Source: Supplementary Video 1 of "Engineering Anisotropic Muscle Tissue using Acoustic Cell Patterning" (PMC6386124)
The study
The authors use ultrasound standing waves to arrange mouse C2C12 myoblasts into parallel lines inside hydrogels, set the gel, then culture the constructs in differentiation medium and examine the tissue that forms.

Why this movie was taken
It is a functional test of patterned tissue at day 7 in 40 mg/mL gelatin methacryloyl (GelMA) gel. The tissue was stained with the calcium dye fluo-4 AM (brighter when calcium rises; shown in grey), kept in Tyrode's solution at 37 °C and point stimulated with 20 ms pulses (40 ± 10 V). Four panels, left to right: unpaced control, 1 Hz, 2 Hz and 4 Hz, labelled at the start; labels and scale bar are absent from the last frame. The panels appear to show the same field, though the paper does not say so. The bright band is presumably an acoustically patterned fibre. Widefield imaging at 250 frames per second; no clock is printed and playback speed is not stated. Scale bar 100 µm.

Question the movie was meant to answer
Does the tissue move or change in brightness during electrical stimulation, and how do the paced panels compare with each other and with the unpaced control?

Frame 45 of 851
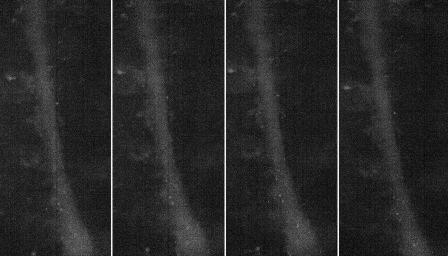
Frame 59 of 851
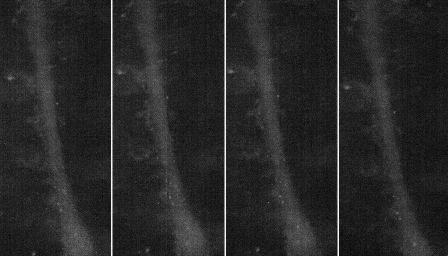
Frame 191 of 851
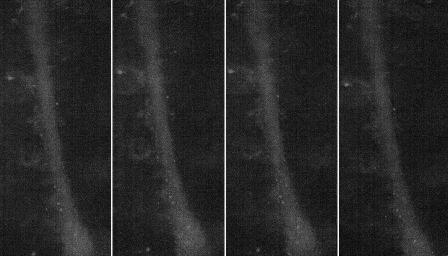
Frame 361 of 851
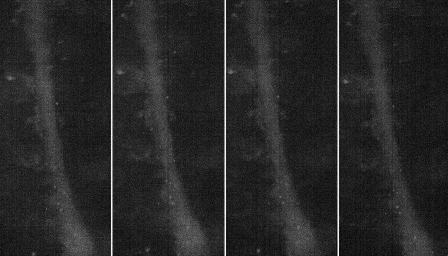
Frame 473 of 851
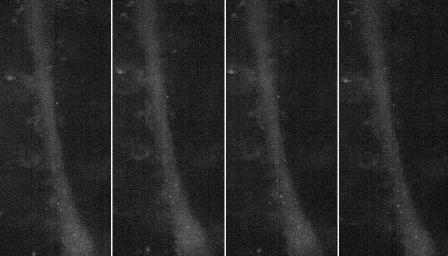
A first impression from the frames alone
The fast spike fades while the slow component persists. Seen in the kymograph: the first kick near 47 is almost all brief spike, returning nearly to baseline. Later kicks have a smaller or less distinct spike but keep a clear step that slides back slowly, of roughly similar size from about the fourth kick onward. The reported fade from about 30 to 16 µm therefore seems to come mostly from the fast part. Inference: two processes with different histories are superposed, for example a direct electromechanical impulse and a slower viscoelastic or contractile response. Uniform muscle fatigue would be expected to shrink both.

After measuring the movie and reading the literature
Pulsed muscle gel: fast jerk and slow slide
In one recording at 4 Hz, each of 14 electric pulses jerked the whole field of gel and cells for about as long as the pulse and was followed by a slow slide; the jerk weakened, but after the first few pulses the slide weakened too, so two separately fading processes are not established, and whether gel or muscle drives the motion is untested.

What is untested comes first. No cell-free gel, contraction block or altered pulse was filmed, so the cause of this motion cannot be settled. Everything rests on 14 kicks in one field.

The first reader proposed that under 4 Hz pacing a fast jerk fades while a slower movement persists, hinting at two processes. The two-part shape is real. In 14 of 14 kicks a brief displacement lasts two to three 8 ms samples, near the 20 ms pulse length, and is followed by a step that slides back over roughly 100 ms. The unpaced panel stays still. The bright cell's peak falls from about 22-34 to 15-18 µm and the jerk shrinks in the cell, the panel and all three strips.

That the slow part persists is not established. Kick 1 has almost no step, and steps then grow until kick 4. From kick 2 the step declines significantly in the cell, the whole panel and the top strip, but only weakly in the middle and not significantly in the bottom strip. Comparing kicks 11-14 with kicks 2-4, the jerk drops to 0.64-0.72 and the step to 0.62-0.83. The ratio of the two shows no significant trend in the model-free measures, but this test is weak, with power 0.27-0.77, and one fit variant for the cell did show a falling ratio. The early contrast may reflect friction: the panel is already relaxing at frame 1 and the cell jumps late after kick 1.

What drives it? The off-bundle bright cell steps at least 0.84 as far as the whole panel in 14 of 14 kicks, and the field shifts upward in 11 of 13 intervals. No pulse-locked calcium rise appears at 4 Hz, although an injected 1% rise is recovered. In C2C12 culture elsewhere a similar dye about doubled. I favour a largely passive push on the gel or sample (about 0.55).

One result opposes a purely rigid shift. The lower strip moves further than the upper in 13 of 14 kicks, increasingly so, and a rigid control does not reproduce this. Contraction or a push from below would both do it, so a muscle contribution stays open (about 0.27 with a passive jerk).

Fig S14 already plots the motion, including the brief first deflection and later sawtooth, without splitting it. The nearest C2C12 pacing paper opened measured local shortening with clear calcium. What remains new is a caution on reading this trace as contraction, not a new muscle behaviour.

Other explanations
1) Passive pulse-time impulse plus a real slower contraction (the first reader's idea), about 0.27. For: two time scales; compression that grows over 13 of 14 kicks; step grows over kicks 1-4 and fades least in the bottom strip, 0.83. Against: step present by pulse end; no 4 Hz calcium rise; off-bundle motion nearly equal; step still declines in cell, panel and top strip.
2) All muscle, with fatigue, about 0.08. For: after kick 1-3 spike and step decline by similar factors. Against: spike length, ratchet, no calcium, no fade at 2 Hz in 7 kicks.
3) Fade made by frame sampling or compression, about 0.07. For: only every second frame; in the last 3 kicks the peak comes a sample earlier. Against: simulated phase changes alter a 3.5-5 frame spike by at most about 26%, so it could account for much of the smaller panel and strip fade (28-36 %) but not the cell's larger one.
4) Focus drift or bleaching, about 0.03. Cell brightness 90-91 and fine detail flat throughout.

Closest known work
Nearest opened: PMC6386124 (source), same recording, whole-motion trace plotted in Fig S14. What is left as new is only a decomposition of that trace: spike fade, later step decline, growing compression, and the lack of a 4 Hz calcium signal.
PMC5805275 (opened): MUSCLEMOTION method, undirected pixel difference; does not treat this case.
PMC3534077 (opened): C2C12 myotubes at 1 Hz, 3 ms, 50 V; shortening measured between two points on a myotube, Fluo-8 about doubled, contraction comparable after 1-3 h. Differs: 2D culture, clear calcium.
PMC9421439 (opened): C2C12 3D myooids, 50 V, 20 ms; twitch force and time to peak measured, values not in the passages read.
PMC13712214 (opened): charged hydrogel micro-cantilevers bend in 100-200 ms in a field; different gel, size and slower.
PMC10640616, PMC12487923 (opened), PMC9282836 (opened, no match): nothing on passive gel motion in the passages read.
PMC4551975, PMC9414362: search abstracts only; electro-driven gel walkers and electrolysis bubbles, leads not tests.

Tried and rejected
Joint spike-plus-exponential fits: split depends on sub-frame onset, so model-free values preferred. Fixed-template strip comparison: a rigid control showed 0 to 0.48 px false bottom-minus-top, so its 0.6% and 0.25% compression figures are withdrawn; local templates replaced it and passed the control. Sampling phase, focus and bleaching, duplicate frames (none). An injected calcium rise served as positive control. Failed runs: checks (no output) and 8 (error). Searches for cell-free or contraction-blocked stimulation controls found none matching.

